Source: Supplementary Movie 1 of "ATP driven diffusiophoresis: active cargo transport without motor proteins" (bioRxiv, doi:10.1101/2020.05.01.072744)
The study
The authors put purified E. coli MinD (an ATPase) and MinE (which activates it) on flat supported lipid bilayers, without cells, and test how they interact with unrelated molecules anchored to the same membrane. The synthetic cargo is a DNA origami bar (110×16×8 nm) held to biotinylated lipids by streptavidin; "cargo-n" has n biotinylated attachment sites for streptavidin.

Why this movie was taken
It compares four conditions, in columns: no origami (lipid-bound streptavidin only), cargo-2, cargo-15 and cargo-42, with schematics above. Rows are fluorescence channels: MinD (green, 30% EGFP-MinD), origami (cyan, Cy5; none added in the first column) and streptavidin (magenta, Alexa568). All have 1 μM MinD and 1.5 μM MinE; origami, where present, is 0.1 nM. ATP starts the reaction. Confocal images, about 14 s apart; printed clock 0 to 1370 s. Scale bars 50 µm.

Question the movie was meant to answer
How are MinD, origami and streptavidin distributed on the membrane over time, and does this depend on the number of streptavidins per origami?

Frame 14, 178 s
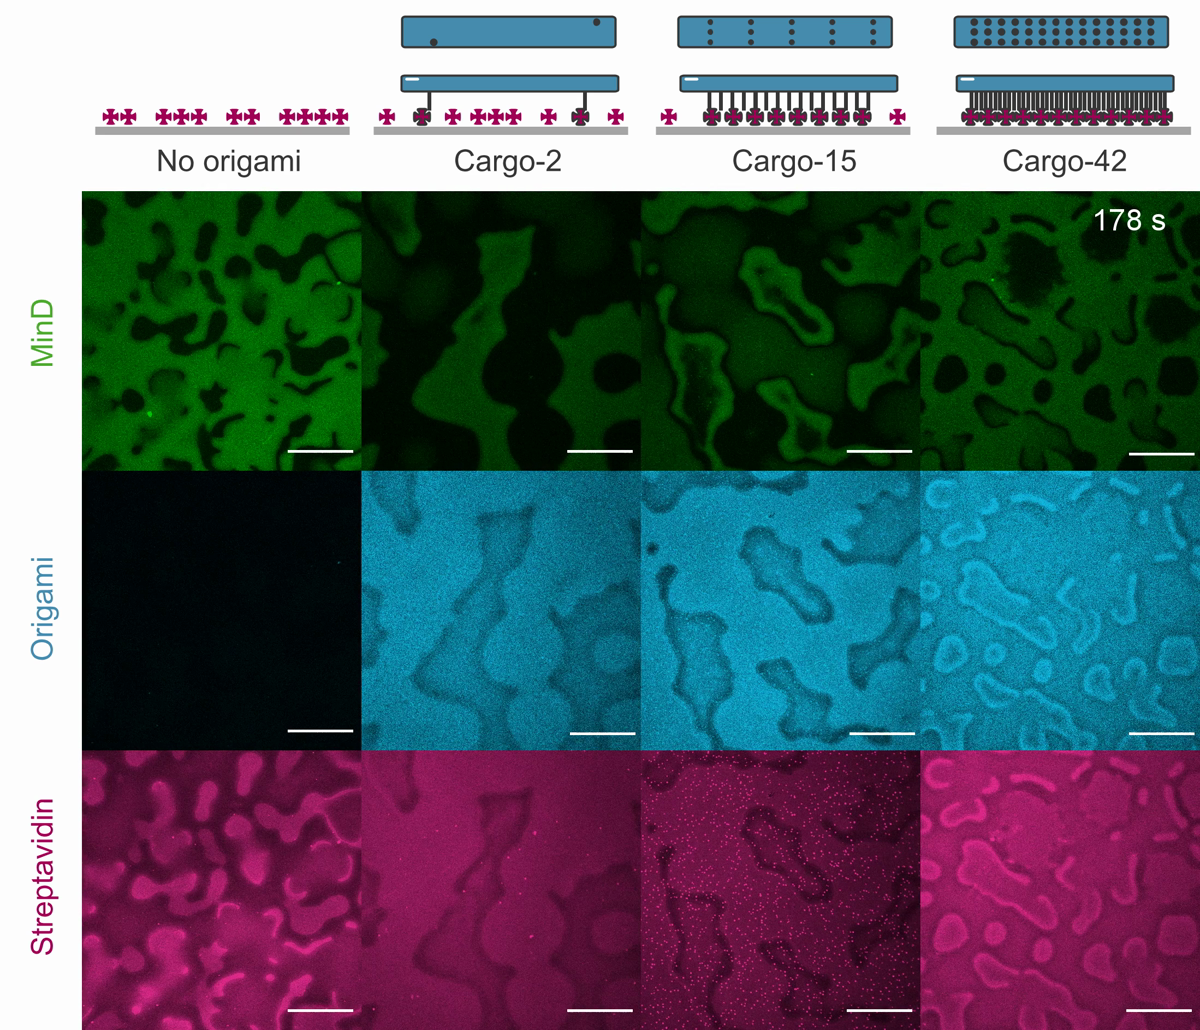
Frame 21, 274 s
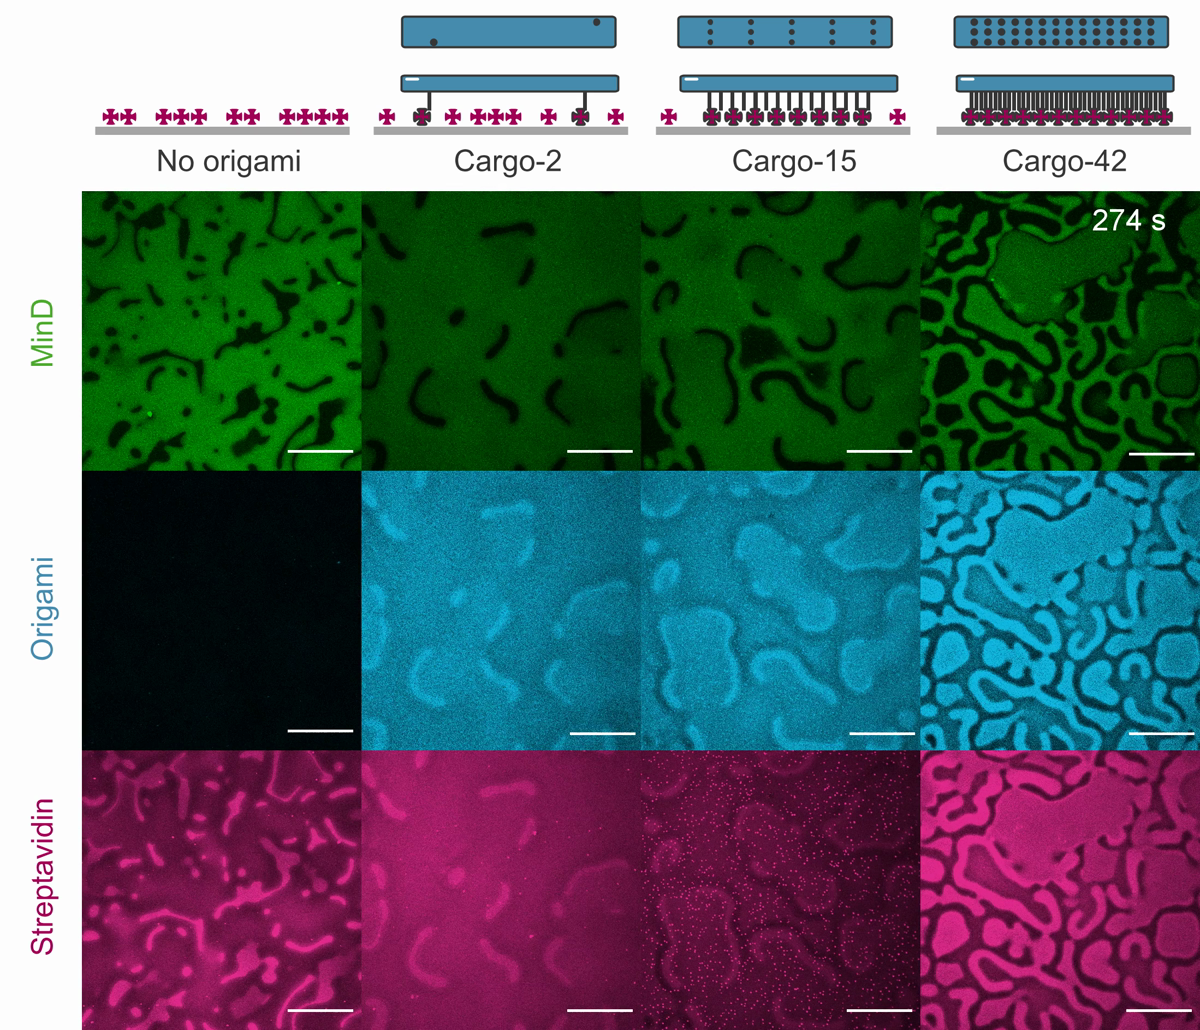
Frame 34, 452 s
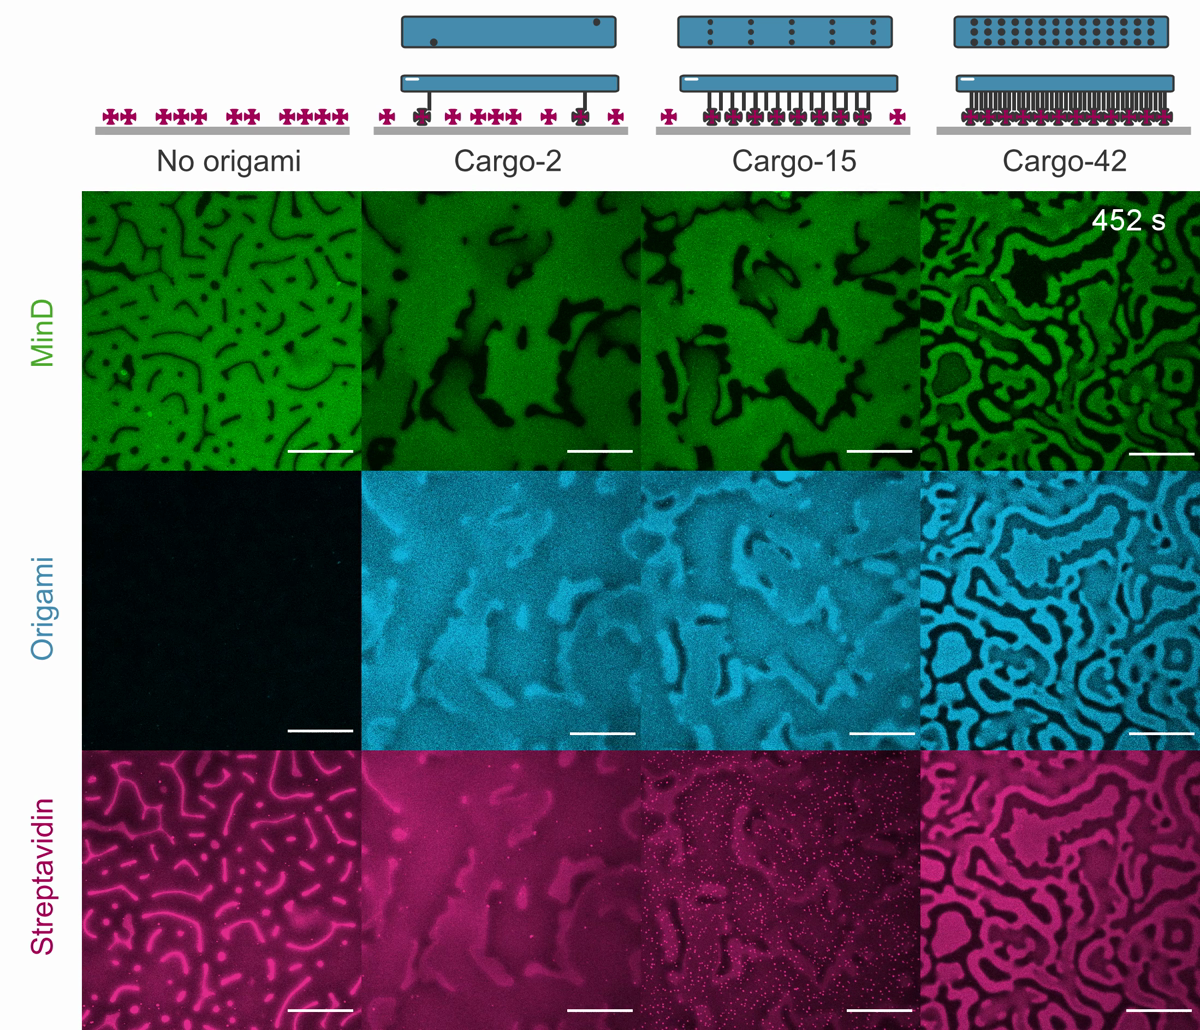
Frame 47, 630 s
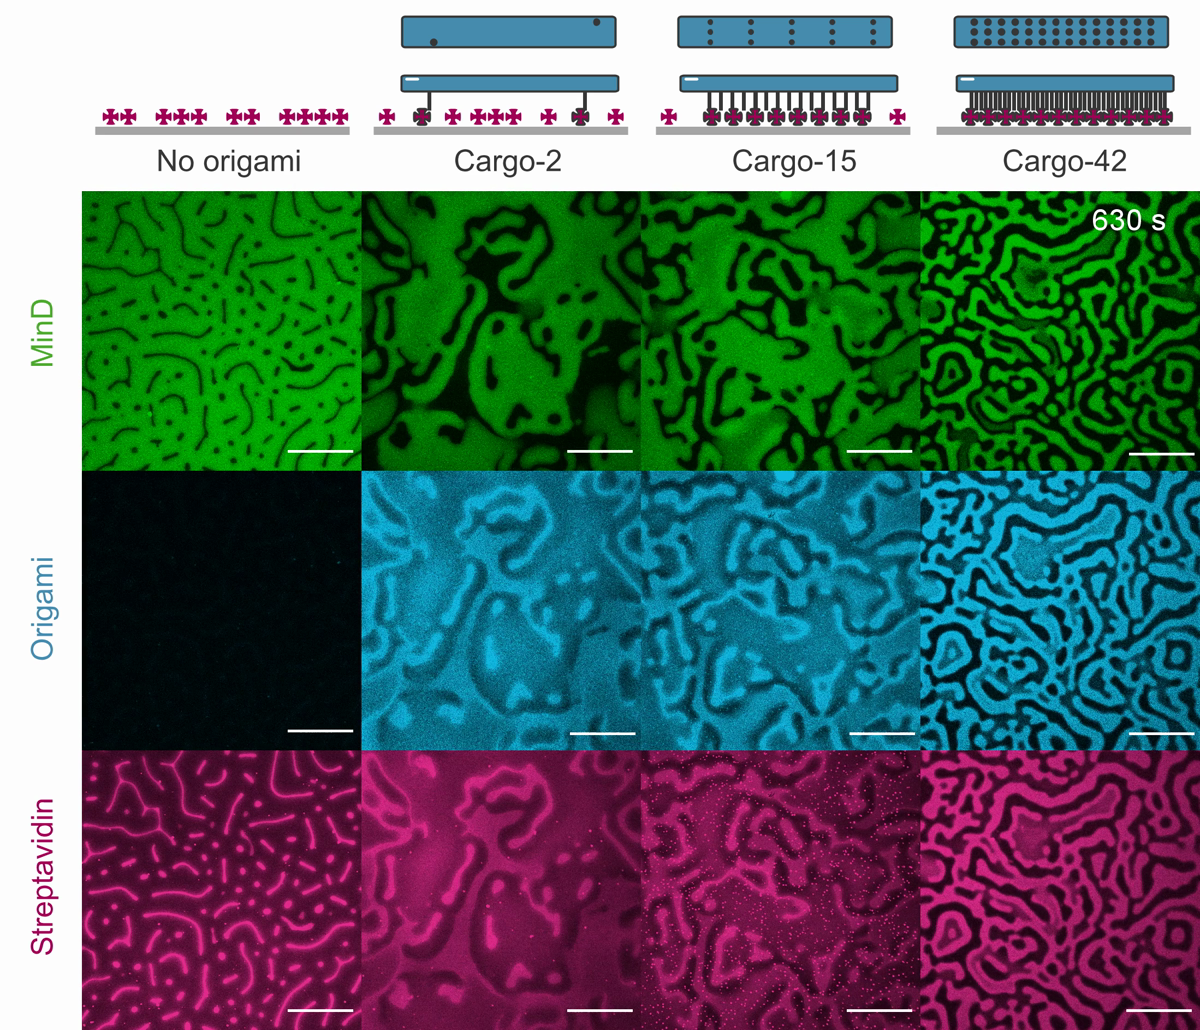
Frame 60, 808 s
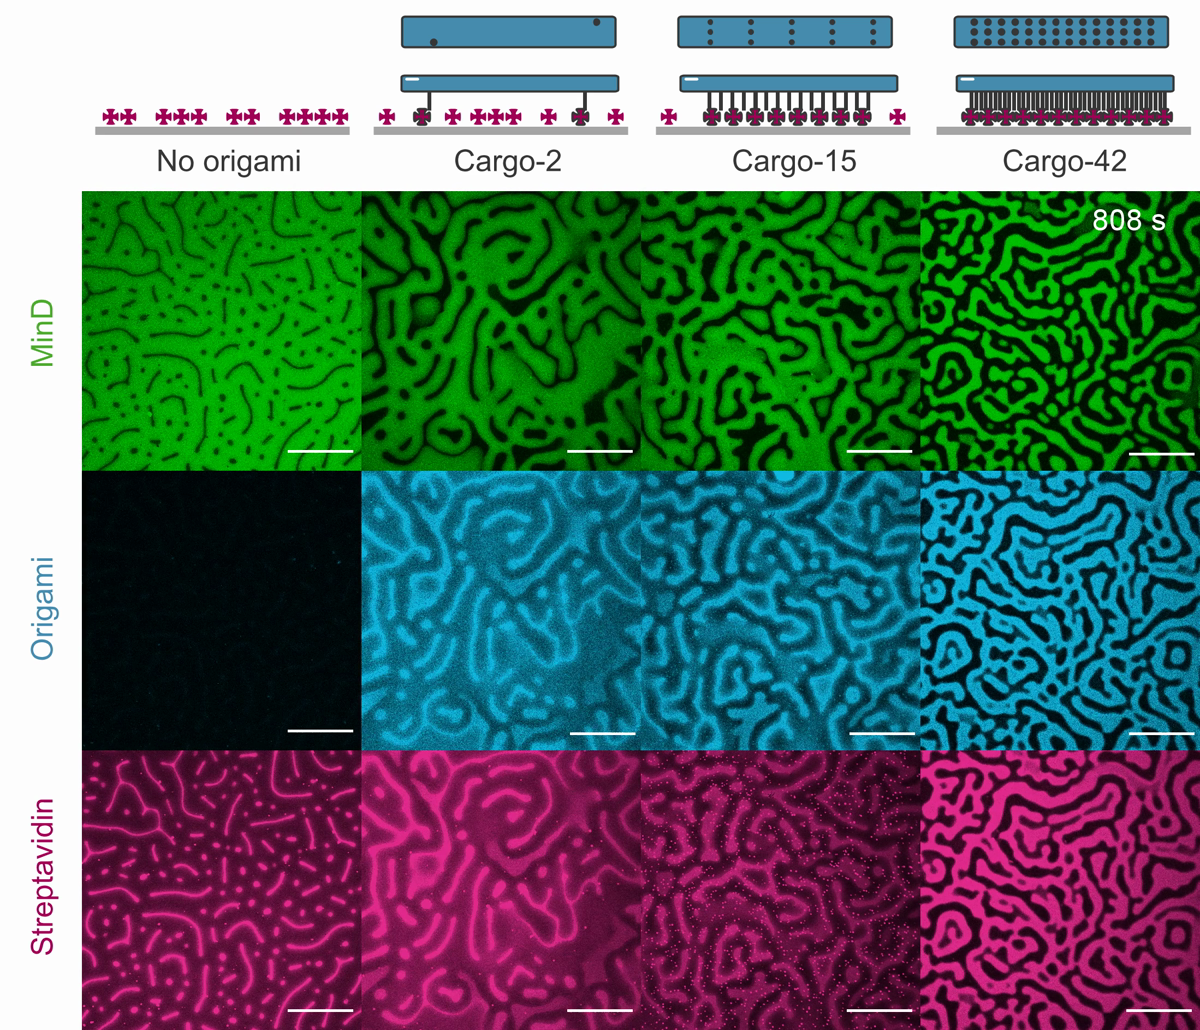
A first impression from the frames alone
Cargo is lowest in a moat just inside the MinD border and recovers deeper inside the MinD domain. Frames: origami is darkest in rims just inside MinD borders (150-191 s, 301-342 s), and dark margins still flank bright bands at 616-808 s, while the interior of broad MinD domains stays intermediate. Inference: if MinD merely excluded cargo by local density and the interior were evenly covered, cargo should be equally low throughout. A lasting moat implies a MinD maximum at the border, an active flux near it, or an interior that diffusion has not yet reached. These options bear directly on crowding versus friction.

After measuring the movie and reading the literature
Cargo-poor moat is a diffusion lag
When a MinD domain appears on the membrane, DNA-origami cargo is first cleared from a strip a few micrometres wide just inside its edge, and in the single-cargo recordings ordinary diffusion of cargo that is driven only where MinD density changes is enough to explain why the middle of broad domains stays filled.

Purified MinD and MinE push unrelated membrane-anchored cargo into the MinD-poor parts of their patterns. The first reader noticed that, early on, cargo is lowest in a strip just inside a MinD domain's edge. That is seen: the rim is below the deep interior in 49 of 50 cargo-2 frames and 44 of 44 cargo-15 frames, one field each. A stricter measure lowers cargo-2 to 34 of 44. The dip sits 2.5-3.5 um inside and half-recovers by 5.5-10.5 um. MinD is raised under it in only 2 of 94 frames, and channels are aligned.

The cause is inferred, since neither MinE nor fluxes were imaged. The best candidate is a diffusion lag. I simulated cargo that diffuses and drifts down the measured MinD gradient, with nothing special at borders and no refitting. Moat depth was closer to this than to cargo at instant equilibrium in 40 of 44 cargo-2, 44 of 44 cargo-15 and 31 of 32 cargo-42 frames; mirrored MinD gave no correlation. Mature narrow bands lack the moat in 11 of 12 profiles of another movie.

Several results go against a general claim. With two cargoes together, cargo-2 shows the moat in 11 of 34 frames and the model fails for it (r 0.16), while cargo-42 fits (34 of 34). Streptavidin without origami shows it in 10 of 19 frames. The model overshoots the ridge outside borders and needs a weaker drift later on. The claim is therefore limited to origami as the only cargo.

The moat does not separate crowding from friction: any drift following the MinD gradient makes it. Nor can it yet exclude a permanent border effect, because still borders lasted at most 164 s, less than the diffusion time. In cargo-42 the rim does carry extra MinD (14 of 19 frames), so mutual exclusion may contribute there.

The paper shows these early images and kymographs but, in what I read, neither describes nor plots the moat; its analysis concerns settled patterns. The nearest opened paper reports that MinDE-made streptavidin gradients take several hundred seconds to even out, so the physics is familiar.

A weaker lead: cargo-2 seems more mobile inside live MinD domains than the 0.06 um2/s tracked without MinE, which leaves 41-46% of variance unexplained against 20-25% with unreduced mobility. The fit also inflates mobility outside, so model error or collective diffusion is as plausible. Single-cargo tracking or FRAP inside live domains would decide.

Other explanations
1. MinD maximum at the border: rejected as the general cause for cargo-2/15 (rim MinD above 1.05 in 2 of 94 frames). For cargo-42 (14 of 19) it remains open and could be cause or consequence; instant equilibrium there gives a mean ratio of 0.904 against 0.750 observed, so it explains part at most. About 8%.
2. A special active flux at the border, beyond the local MinD gradient: untested because MinE and fluxes were not imaged; the simulation does not need it. About 10%.
3. Friction versus crowding: not decided. Any drift that follows the MinD gradient gives this transient; the first reader's contrast (exclusion means equally low cargo throughout) holds only at equilibrium (inference).
4. Registration, optics or bleed-through: under 2% (aligned channels; MinD flat under the moat; other dyes in Movie 3).
5. The reader's refuter, moats filling once borders are still: not seen up to 164 s; rim/deep is lower at older borders (cargo-15 0.967 new, 0.835 oldest; cargo-2 0.958 and 0.928). That is shorter than L^2/D of about 220 s for 12 um, so this test cannot separate diffusion from a permanent border effect. The decisive version, a broad domain held still for over 10 min, does not occur in these movies.

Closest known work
Nearest opened: PMC6158289 (Ramm 2018, keyword passages). Same: MinDE moves lipid-anchored streptavidin and the resulting large-scale gradients take several hundred seconds to even out. Differs: travelling waves and spirals, and no moat inside fresh quasi-stationary domains in the passages read.
Opened by keyword: PMC10689845 (Dictyostelium dynamic partitioning). Same: lateral redistribution of anchored proteins. Differs: whole-zone depletion in cells, no rim in those passages.
Not opened: PMC8155659 (abstract opening only). The journal version of the source was not found by two searches.
Left as new: the measured width, depth and disappearance of the moat, and that a local-gradient-plus-diffusion model accounts for it in single-cargo fields.

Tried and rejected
MinD peak for cargo-2/15. Instant local equilibrium. Registration error. Border-age test as decisive (too short). One-cargo model for cargo-2 in the two-cargo movie: failed. Deep moat for streptavidin without origami: shallow at frame 16 (0.84 rim, 0.94 deep) but 10 of 19 frames overall, so no claim is made for it. First coarse mobility fit misassigned a synthetic 0.05 to 0.15 and was redone.

